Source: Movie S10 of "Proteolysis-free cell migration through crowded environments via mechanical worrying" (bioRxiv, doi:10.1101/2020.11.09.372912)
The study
The authors study how rounded, blebbing melanoma cells behave in soft, dense surroundings, and use light-controlled proteins to test how signalling inside the cell relates to its surface blebs.

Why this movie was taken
It is part of the optogenetic tests. MV3 human melanoma cells express SSPB-tagRFP-Tiam1; Tiam1 is an activator specific for the small GTPase Rac1. With a membrane-anchored iLID partner, 488 nm light brings Tiam1 to the membrane locally. The grey image appears to be the transmitted-light (phase contrast) view; no fluorescence is displayed. Coloured squares are blebs found automatically by software, in random colours that carry no measurement; the attached lines are probably their tracks. Tracking was confined to the stimulated area, so unboxed blebs elsewhere are expected. The black dashed box marks where and when light is applied, starting at 00:00. Clock in min:s, from -05:00 to 04:55, about 5 s per frame (120 frames; the caption says 200). Scale bar 10 µm.

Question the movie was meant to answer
Does local Tiam1 photoactivation affect the blebs in the lit region, and if so, how?

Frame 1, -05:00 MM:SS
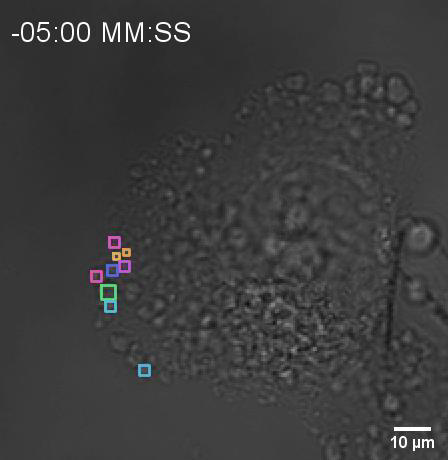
This MV3 melanoma cell is blebbing around much of its margin. A bleb forms where the plasma membrane detaches from, or the membrane breaks through, the actomyosin cortex: myosin II contraction pressurises the cytoplasm, which pushes the loosened membrane outward as a rounded bulge. In other blebbing cells, actin then reassembles under that membrane, and myosin pulls it back, usually within a minute or two. Rac1 works on the same actin network: when active, it drives branched actin assembly through WAVE and Arp2/3, which typically favours flat lamellipodia, and it can oppose RhoA-driven contractility. Bringing Tiam1 to one patch of membrane should therefore test whether local Rac1 activity suppresses blebs, promotes them or changes their size and lifetime there.

Five minutes before light, Tiam1 should be mostly cytosolic and Rac1 at its basal level, though neither is visible here. The cell already carries rounded protrusions a few micrometres across, the largest clustered on the upper edge, outside the tracked zone. On the side to be lit, the software finds nine blebs, eight of them crowded together, and no broad, smooth lamellipodium is evident. This edge thus starts with active bleb formation as its probable baseline, but a single frame cannot show growth or retraction.

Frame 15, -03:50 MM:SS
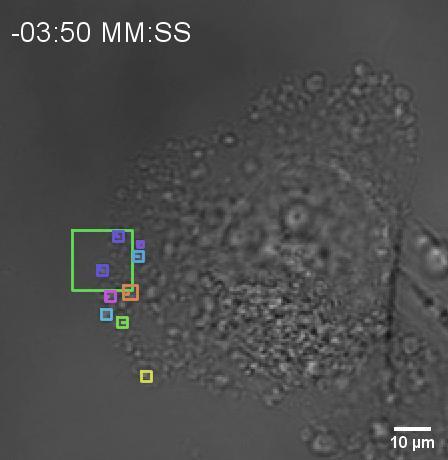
The cell is turning its blebs over within about a minute, which supports active blebbing as the baseline. One tracked bleb at the outer edge moves inward roughly 3–4 µm over the first 45 s while its detection shrinks, and it is gone by -04:00. That fits actin reassembling under the membrane and myosin pulling it back, though neither protein is visible. Neighbouring blebs are lost and new ones found nearby, so detections rise from nine to about fifteen, then return to about nine bleb-sized ones. This probably reflects local pressure release and cortical repair out of step with each other, plus some detection error.

On the upper margin, outside the tracked zone, the largest blebs give way to smaller bulges, so the change is not confined to one side. With no light yet, a rise or fall of this size needs no extra Rac1 activity. The roughly 16 µm square now appearing covers mostly empty medium and is probably a false detection.

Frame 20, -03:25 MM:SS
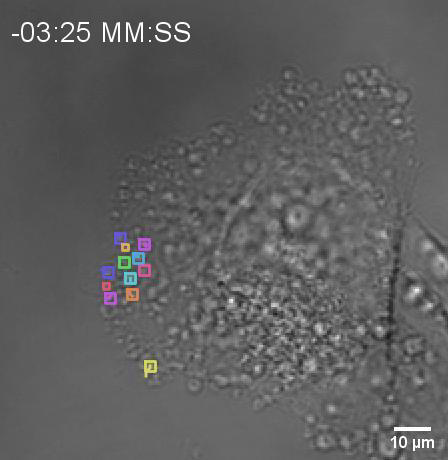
The cell keeps blebbing before any light, and its blebs are turning over on staggered schedules. Most of the tracked blebs barely move over these 25 s, while the lowest one shifts about 3 µm toward the cell body, fastest at first and then slowing. That pattern fits a retracting bleb, with myosin probably pulling on a newly rebuilt actin cortex. It keeps its detected size, though, so the tracker may instead have settled on a neighbouring bulge.

Bleb-sized detections rise from nine to twelve: two drop out lower on the edge while several appear among the crowded blebs. New blebs probably contribute, but counts are not a clean readout of birth and death. A rounded bulge still sits near one of the lost detections, and structures inside the cell sharpen, so a focus shift could change what the software finds. The oversized square disappears, supporting a false detection. Outside the tracked zone, the upper-margin blebs also rearrange, so this remains baseline fluctuation.

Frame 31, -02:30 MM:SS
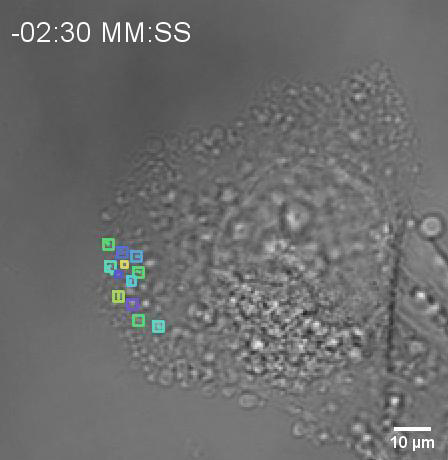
The cell keeps blebbing in a steady but uneven rhythm. Tracked blebs fall from twelve to seven in about 20 s, then return to twelve by -02:40 and hold there. Basal signalling alone can therefore nearly halve and restore the count within 45 s, so a brief dip after light would not by itself show a Rac1 effect.

The blebs also differ in lifetime. One found at the outer edge at -03:20 moves inward about 4 µm over 20 s and is gone by -02:55, which fits myosin pulling back a repaired cortex. At least two bulges slightly further in stay almost still for all 55 s. They may be blebs in a stalled phase, blebs seen on the upper surface, or successive bulges joined into one track.

Outside the zone, the large blebs on the upper margin give way to finer bulges, while rounded blebs now stand out on the upper-left and lower edges. Blebbing activity thus probably shifts around the cortex.

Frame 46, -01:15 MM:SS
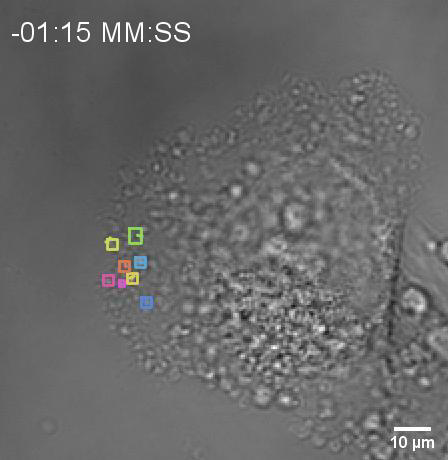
The cell keeps blebbing without light, but the tracked edge ends less populated: detections hold at twelve to thirteen until -02:10, drop to eight at -02:05, then fluctuate between seven and ten, ending at eight. The drop falls within one 5 s step as the picture abruptly brightens, and the nuclear outline blurs over the interval, so some blebs are probably missed rather than lost. A sustained dip after light would need comparison with this drift.

One bleb found at the outer edge at -02:00 moves inward about 2.5 µm between -01:50 and -01:40, creeps about 1 µm further over the next 20 s, and is gone by -01:15. Fast-then-slow retraction fits myosin pulling on a rebuilt cortex until the membrane is back at the cell body. A neighbour deeper in the cluster is tracked throughout, drifting less than about 3 µm, again suggesting a stalled bleb or several joined.

Just above the tracked cluster, an unboxed bleb about 5 µm wide stands out by -02:15 and fades by about -01:40, so larger blebs also come and go here without extra Rac1 activity. Rounded blebs persist along the lower margin, so blebbing has not stopped cell-wide.

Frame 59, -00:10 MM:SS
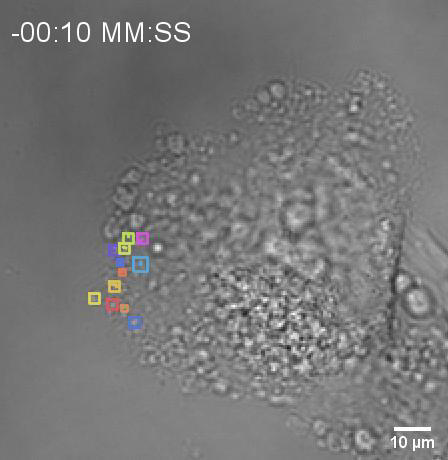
The cell enters the light test blebbing more vigorously than a minute ago. This first shows on the margin just above the tracked cluster: a rounded bleb stands out by -01:05, a second appears above it at -00:40 and reaches about 7 µm by -00:35, and several of about 4–6 µm follow there and along the upper edge by -00:20. Along the unlit lower margin, a bleb fades by about -00:25 while others persist. Contractile pressure, weak cortex, or both have probably shifted locally.

In the tracked zone, detections climb from eight to thirteen at -00:30, fall to eight, then reach twelve. Thus the earlier dip was temporary. One tracked bleb shrinks by about a third between -00:40 and -00:20 while barely moving, consistent with partial retraction. Another stays nearly fixed throughout. The outermost new detection lies beyond the obvious margin and may be false.

No light has been applied, yet blebs up to about 7 µm already form beside the future lit zone, so a later fall could partly be a return toward the average, and a later rise could continue this trend. Unlit neighbouring edges provide the useful comparison.

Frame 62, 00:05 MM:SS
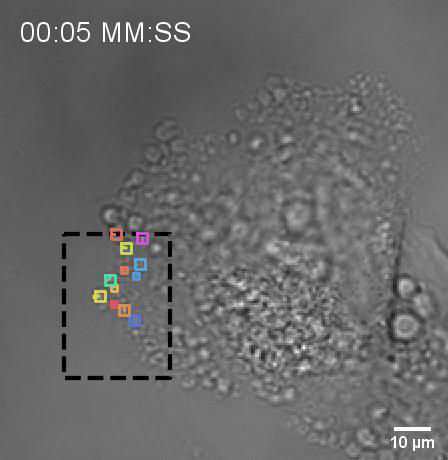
The cell has now been lit for about 5 s, and the lit edge keeps blebbing with no distinct response. In other work, iLID recruits SSPB fusions within seconds, so Tiam1 is probably reaching this membrane, but Rac1 activation and actin remodelling usually need longer to reshape an edge. Detections go from twelve to fourteen at -00:05, then eleven at 00:00 and twelve now. The drop coincides with light onset and falls within baseline flicker, so it is poor evidence for Rac1 acting.

The outermost tracked bleb moves inward about 1.5 µm, mostly by 00:00. Its coherent movement makes a real, faint bleb more plausible than I suggested, perhaps starting to retract.

Unlit blebs change too: bulges on the upper-left edge rearrange, and one just above the lit zone sharpens. Far from the light, beside the neighbouring cell, a bleb about 7 µm wide appears within 5 s, as expected for pressure-driven expansion, although its owner is unclear.

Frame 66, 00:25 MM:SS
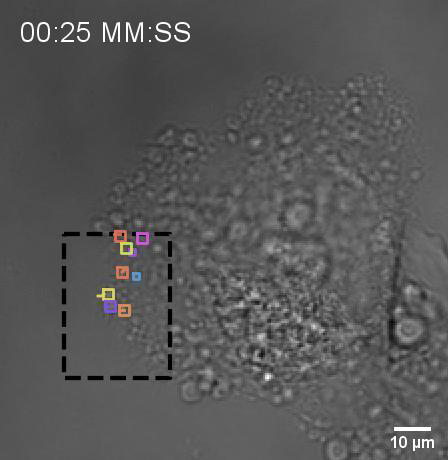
The lit edge carries fewer detected blebs after 25 s of light, but it has not clearly left its baseline. Detections fall from twelve to ten at 00:10, reach eight at 00:20 and end at nine, counts the cell also reached without light. No smooth, flat lamellipodium is evident, as might be expected if Rac1 were already driving strong branched actin assembly. Recruited Tiam1 may be acting, but these frames cannot show it.

The outermost tracked bleb moves inward another 2 µm, mainly after 00:15, while keeping its detected size. This supports retraction under way, probably by myosin. Losses are mainly in the middle and lower lit edge, where fine bulges remain, so some missed detection is likely.

Unlit edges provide a mixed control: the sharp bleb just above the lit zone fades and the upper-left bulges become smaller, whereas a bleb about 5 µm wide swells on the lower margin just beyond the lit zone. Pressure-driven blebbing therefore continues elsewhere, and local loss alone does not require Rac1.

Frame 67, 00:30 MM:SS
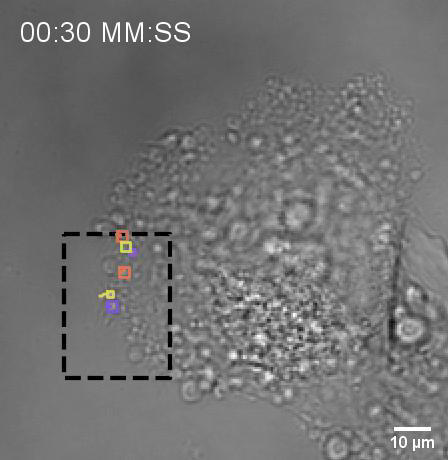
The lit edge is probably retracting some blebs while forming others, so 30 s of light has not stopped bleb formation there. Detections fall from nine to six, one below the lowest count I noted before light. But two faint, rounded bulges about 3–4 µm wide now stand out without boxes, one just outside the middle tracked blebs and one on the lower lit edge. The true loss is therefore smaller than the count suggests; an abrupt brightening in this frame may affect detection.

The outermost tracked bleb shrinks from about 3.3 to 2.2 µm as it edges inward, strengthening the case for retraction by a rebuilt, contracting cortex. Three other tracked blebs also shift inward by roughly 0.5–0.7 µm, while the large bleb on the unlit lower margin holds its position and size. Slight local retraction is thus possible, but one 5 s step cannot tie it to Rac1.

Just below the lowest tracked bleb, the margin also shows a faint, thin streak pointing outward. It could be the start of a membrane fold, which Rac1-driven actin might raise, but it is too faint to interpret alone.

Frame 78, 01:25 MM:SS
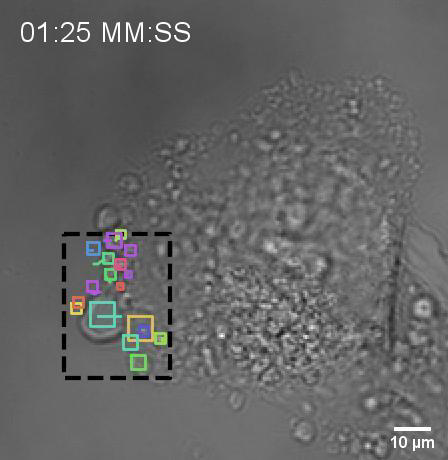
The lit edge first raises a thin fold, then swings toward more and larger blebs, the opposite of the suppression I considered earlier. From about 00:35 a narrow, sharp ridge projects outward below the tracked cluster. It reaches roughly 6–7 µm by 00:45, pivots, and is no longer distinct by 01:05. In other cells, activating Rac1 with light raises sheet-like ruffles (PMC8042924), so this may be a small ruffle and the first sign of Rac1 acting, although a wrinkle in slack membrane could look alike.

Blebbing then surges. A shallow arc where the ridge stood becomes a rounded bulge by 01:20 and about 12 µm wide by 01:25. Expansion within 10 s fits pressurised cytoplasm pushing detached membrane outward; actin remodelling at the fold may have weakened its attachment, though no protein is visible. Detections bottom out at about four at 00:40, rebound to about twelve by 01:00 and reach about eighteen, a figure inflated by overlapping boxes.

Just above the lit zone, another bleb swells to about 6 µm, perhaps through spillover or chance, while the large unlit bleb on the lower margin disappears. The gain is thus concentrated in or beside the light, favouring local promotion, but one surge still needs to persist.

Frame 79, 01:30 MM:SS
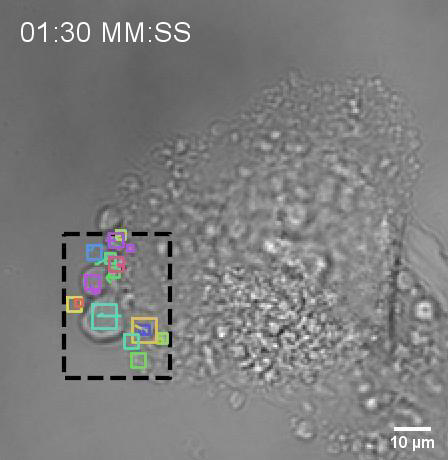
The lit edge inflates a second bleb directly beside the large one, so its surge is still building after 90 s of light. Where the previous frame showed a box but no clear rim, a rounded bulge about 6 µm wide now stands out. Filling out within 5 s fits pressurised cytoplasm pushing membrane off a locally weakened cortex. The 12 µm bleb, by contrast, keeps nearly the same outline, so its fast expansion has probably stalled, perhaps as pressure equalises or new actin begins to stiffen the membrane.

Detections fall from about eighteen to sixteen because two small inner ones drop out, so the count falls as a large bleb appears, and bleb size is the better readout here. The paired boxes at the large bleb's rim remain doubtful.

The bleb just above the light persists, while the unlit lower margin barely changes. Two neighbouring large blebs strengthen the case for local promotion, possibly through Rac1, but mechanical coupling between them could also contribute.

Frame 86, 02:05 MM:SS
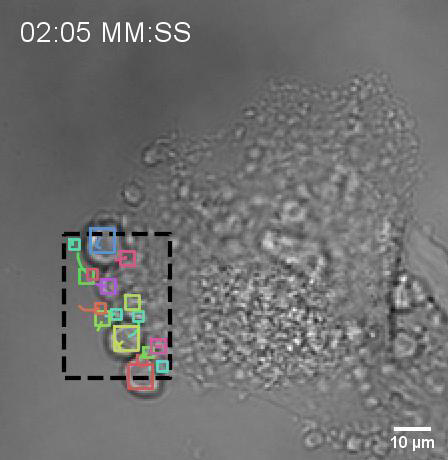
The lit edge now keeps replacing one large bleb with another, so the surge that needed to persist has lasted through two minutes of light. The 12 µm bleb holds until 01:40, but by 01:45 a similarly rounded one stands about 7–8 µm lower along the edge. This handover within 5 s is much faster than the retractions seen here, so cytoplasm may have shifted sideways, tearing membrane from neighbouring cortex as the first bulge emptied.

The bleb just above the light shrinks away by 01:45. Then, within 5 s, a new one about 10 µm wide inflates slightly lower, straddling the zone's upper border. The second bleb enlarges by 01:35, then withdraws inward and is much smaller by 02:05, consistent with cortex rebuilding and myosin pulling. Behind it, a straight ridge about 8 µm long stands on the cell from 01:35 to about 01:50; it may be a dorsal fold or the edge of the bleb's base. At 02:05 another bleb, also about 10 µm wide, appears at the lower border. Detections still total sixteen, hiding this turnover.

Unlit upper-left blebs persist but stay smaller, and the lower-margin bulges dwindle. This favours local promotion, probably through Rac1 weakening or remodelling cortex; retraction evidently still works.

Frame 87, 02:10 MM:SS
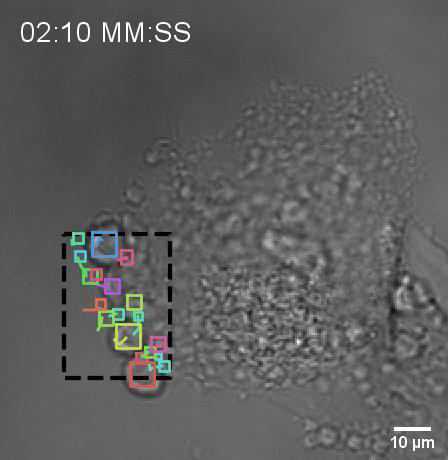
The lit edge appears to pause between bursts: its large blebs stop expanding and may be starting to withdraw, while no new large one inflates. The bleb across the zone's upper border shifts inward by about 1 µm, and the two large ones lower down by about 0.7 µm. Several small neighbours move the same way, by up to 1 µm, while the nuclear region stays put, so the whole cell has not slid. Actin may be rebuilding under these membranes so myosin can pull, but the blebs keep their detected sizes, and one 5 s step is too short to confirm retraction.

The lowest bleb keeps a strong, rounded rim, so its fast growth has probably ended without collapse. Detections rise by about two, but one new box lies beyond any clear margin and adds little evidence. The unlit upper-left blebs fade and also shift slightly inward, so defocus or a wider contraction could contribute. The promotion by light still stands, neither strengthened nor weakened.

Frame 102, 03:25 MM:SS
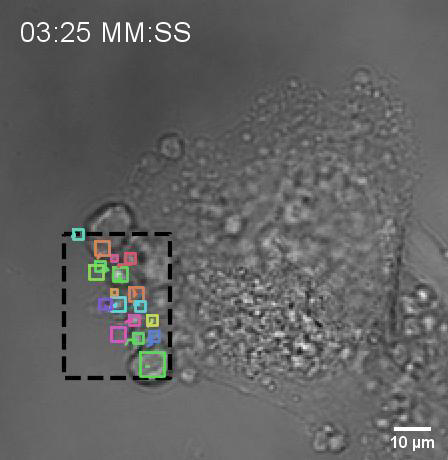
The lit edge completes a cycle of retraction and renewed blebbing, confirming the withdrawal I could only suspect at 02:10. The upper border bleb is much smaller by 02:20, and the lower one has shrunk and moved inward by 02:35, consistent with actin rebuilding and myosin pulling. Smaller replacements about 7 µm across appear mid-edge by 02:15 and lower down by 02:45, then dwindle. Between 03:00 and 03:10 a bleb about 12 µm wide balloons across the upper border, mostly in unlit membrane, and by 03:15 another, about 10 µm wide, inflates at the lower border. By 03:25 a faint, feathery fringe borders the mid-edge, possibly another thin fold. Detections end near eighteen.

The response also reaches the cell's upper surface: coarse, rounded bulges crowd the inner lit zone from about 02:30, probably dorsal blebs or folds.

Unlit membrane changes with distance. Upper-left blebs enlarge from 02:35, one reaching roughly 6 µm, and another of about 6 µm appears just beyond the lower border by 03:00. Yet the rest of the lower margin has lost most of its small blebs, while the far upper margin keeps its fine ones. Spreading Tiam1 or active Rac1, or pressure redirected toward the lit side, could explain this. Local promotion remains likely, but its spatial precision is weaker.

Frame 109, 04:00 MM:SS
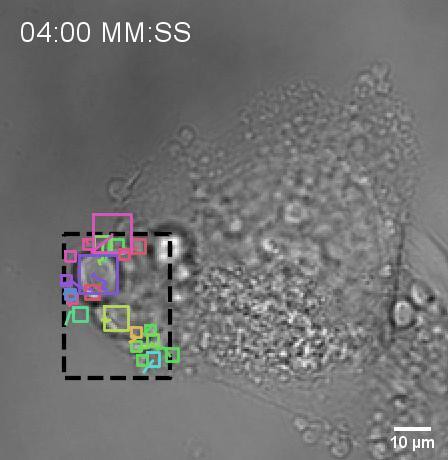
The lit edge now relays its largest blebs from site to site, so strong blebbing continues through four minutes of light. A mid-edge bleb about 11 µm wide inflates by 03:30, where the feathery fringe had been, and enlarges slightly, while the lower border bleb loses its rim by 03:35. By 03:50 the mid-edge bleb is shrinking, and another, about 10–11 µm wide, has ballooned just above it. This alternation suggests that cytoplasm driven from a collapsing bleb helps fill the next weak patch of cortex, though flow is not visible. Retraction still works: the upper border bleb dwindles by 03:50.

Detections reach about twenty-one, but several lie in medium outside the rims. Strongly refractile bulges also grow at the inner border of the lit zone from 03:35, perhaps blebs on the cell's upper surface.

The unlit upper-left bleb fades by 03:50. A straight, thin ridge about 8 µm long stands on that edge at 03:55, and a rounded bleb swells beside it by 04:00, recalling the ridge and bleb that began the response in the light. Large blebs now form mainly inside the light, which again favours local promotion, probably by Rac1 remodelling the cortex. No broad, flat lamellipodium is evident.

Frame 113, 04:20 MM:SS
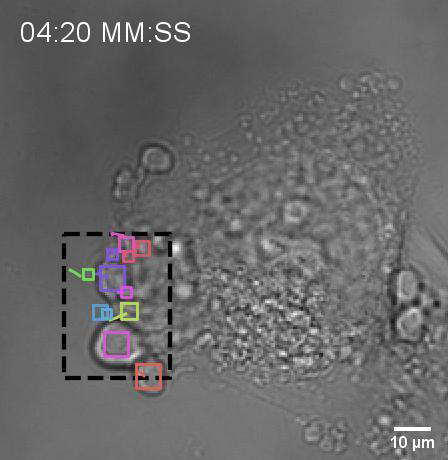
The lit edge hands blebbing downward: as the large mid-edge bleb retracts, two new ones inflate below. The mid-edge bleb shrinks from about 10 to 7–8 µm and withdraws roughly 3–4 µm, consistent with rebuilt cortex and myosin pulling, and the small remnant at the upper border disappears by 04:15. Meanwhile a bleb about 8 µm wide emerges across the lower border by 04:10, and another beside it swells to about 12 µm between 04:15 and 04:20. This order supports a pressure relay, though flow remains unseen. Detections fall from about twenty-one to twelve, and the box understates the largest bleb, so counts miss this vigour.

On the unlit upper-left edge, new blebs form beside the thin ridge by 04:05, and by 04:20 one has grown to about 8–9 µm some 20 µm from the light. This weakens my 04:00 view that large blebs form mainly inside the light. The lower unlit margin, by contrast, is now smooth apart from the bleb at the lit border. Local promotion, probably through Rac1, still looks likely, but spreading signal, shared pressure or spontaneous blebbing could explain the distant bleb.

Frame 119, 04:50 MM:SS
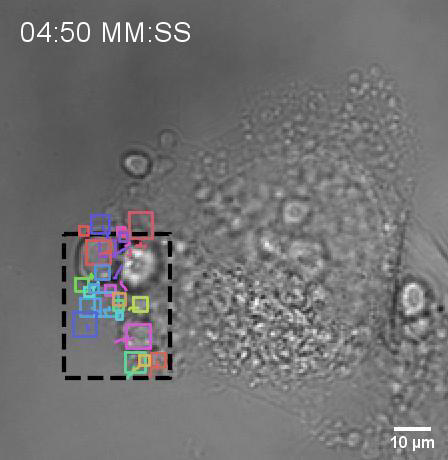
The lit edge sends its blebbing back upward: the two lower blebs retract before new ones inflate above. The lower border bleb shrinks and moves inward by 04:30. The 12 µm bleb holds until about 04:35, then withdraws, shifting roughly 6 µm in all and losing its rim by 04:50, as expected if myosin pulls on rebuilt cortex. At 04:45 a broad rim rises near the zone's upper outer corner, and within the next 5 s a refractile bulge about 10 µm wide appears just inward, perhaps on the upper surface. This order again fits a pressure relay, but without a fixed direction.

Detections climb from twelve to about twenty, yet several lie in medium and the refractile bulge is unboxed.

On the unlit upper-left edge, one bleb dwindles as a neighbour about 7 µm wide replaces it, so turnover needs no direct light. Still, large blebs have recurred in the lit region since 01:25, favouring local promotion by Tiam1, probably through Rac1. One cell cannot exclude spontaneous change or a light effect without Tiam1.

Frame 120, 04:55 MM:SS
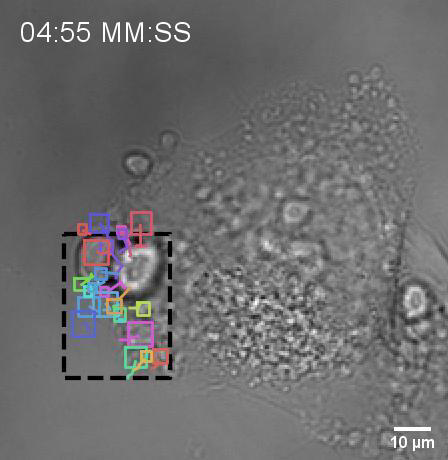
The lit edge ends the movie with its latest burst still inflating. The refractile bulge near the zone's upper inner side spreads by roughly 1–2 µm in 5 s, and its bright patch opens into a ring around a greyer centre. This fits cytoplasm filling a bleb on the cell's upper surface, although defocus could exaggerate it. The rim beside it sharpens into a bleb about 11 µm wide that barely moves, so its fast expansion has probably slowed. Tracked blebs at the lower border shift about 1 µm toward the cell, consistent with continuing cortical repair and myosin-driven retraction.

Detections stay near twenty, with several still in medium. The 7 µm unlit upper-left bleb holds, while the unlit lower margin stays nearly free of blebs.

Over five minutes of light, this edge repeatedly made 10–12 µm blebs, larger than those I noted there before, with no broad, flat lamellipodium but brief thin folds. Local Tiam1 recruitment therefore probably promotes blebbing here, mainly in bleb size. Rac1 may remodel the cortex or its membrane attachment, but replicates and a light-only control are needed.

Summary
This MV3 cell blebs when contractile pressure pushes out membrane where the cortex is weak or detached; blebs then retract, probably as actin rebuilds beneath the membrane and myosin pulls it back. Neither protein is visible here. Before light (-05:00 to -00:05), blebs turned over within about a minute, detections fluctuated between roughly seven and fifteen, and distinct bulges in or beside the future lit zone reached about 4–7 µm. Light from 00:00 should recruit Tiam1 within seconds, but the edge showed no clear change at first, and detections dipped to about four at 00:40. From about 00:35 to 01:00 a thin ridge 6–7 µm long stood out from the lit edge, possibly a small ruffle. By 01:25 a bleb about 12 µm wide had inflated there. Large blebs then recurred along the lit edge or across its borders around 01:45–02:10, 03:05–03:30, 03:50–04:20 and 04:45–04:55, and coarse bulges, probably dorsal, crowded the inner lit zone from about 02:30. Most large blebs shrank or withdrew, so retraction still worked. No broad, flat lamellipodium was evident. Some unlit upper-left blebs enlarged to about 6–9 µm, the unlit lower margin lost most of its small blebs, and the far upper margin kept its fine ones.

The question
The movie answers partly: local Tiam1 photoactivation probably promotes blebbing, chiefly by making larger blebs. The evidence is the contrast between the small bulges at -05:00 and -01:15 and the large blebs at 01:25, 03:25 and 04:55, which recur for over three minutes. Counts rise from about 7–15 to often 16–21, but false and duplicate boxes make them weaker evidence, and at 04:20 they fell to twelve while a 12 µm bleb swelled. The nuclear region stayed in place and its texture was steady, so focus or stage drift does not explain the change. In the study's companion movie, light-activated Rac1 in a blebbing fibroblast likewise gave a bulge of about 10 µm at the lit spot within two to three minutes, which supports Rac1 as the cause. Still, blebbing was already rising before light, some large blebs straddle the border or lie in unlit membrane, and this is one cell without a light-only control. Rac1 activity itself is not shown here.

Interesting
1. A thin ridge precedes the first large bleb: it appears about 35 s after light, and the bleb inflates at the same place by 01:20–01:25. Another ridge stands on the unlit upper-left edge at 03:55 before blebs swell beside it. Rac1 activation raises sheet-like ruffles in other cells (PMC8042924), so branched actin may build a fold first and loosen the membrane for pressure to inflate. The sequence is clear here, its cause uncertain. Image cortical actin and a Rac1 sensor, with catalytically dead Tiam1 and an Arp2/3 inhibitor.

2. Large blebs alternate along the edge: the mid-edge one shrinks as lower ones swell by 04:20, and the reverse follows by 04:50. Collapsing blebs may drive cytoplasm into the next weak patch. I am moderately sure of the alternation, less of a relay. Track cytoplasmic particles, and test whether ablating the cortex of one bleb delays the next.

3. Unlit edges diverge: upper-left blebs enlarge about 20 µm from the light (04:20), while the lower margin becomes nearly smooth by 04:55. Optogenetic GEF responses can spill beyond the lit area (PMC10393062), and redistributed pressure could drain other edges; chance remains possible, so confidence is low. The sign of the Rac1 effect may also depend on place: activating Rac1 at the tip of a melanoma leader bleb raised tiny lamellipodia and retracted it (PMC13364714). Map tagRFP-Tiam1 and Rac1 activity across the whole cell, and compare all edges in replicate cells with and without light.

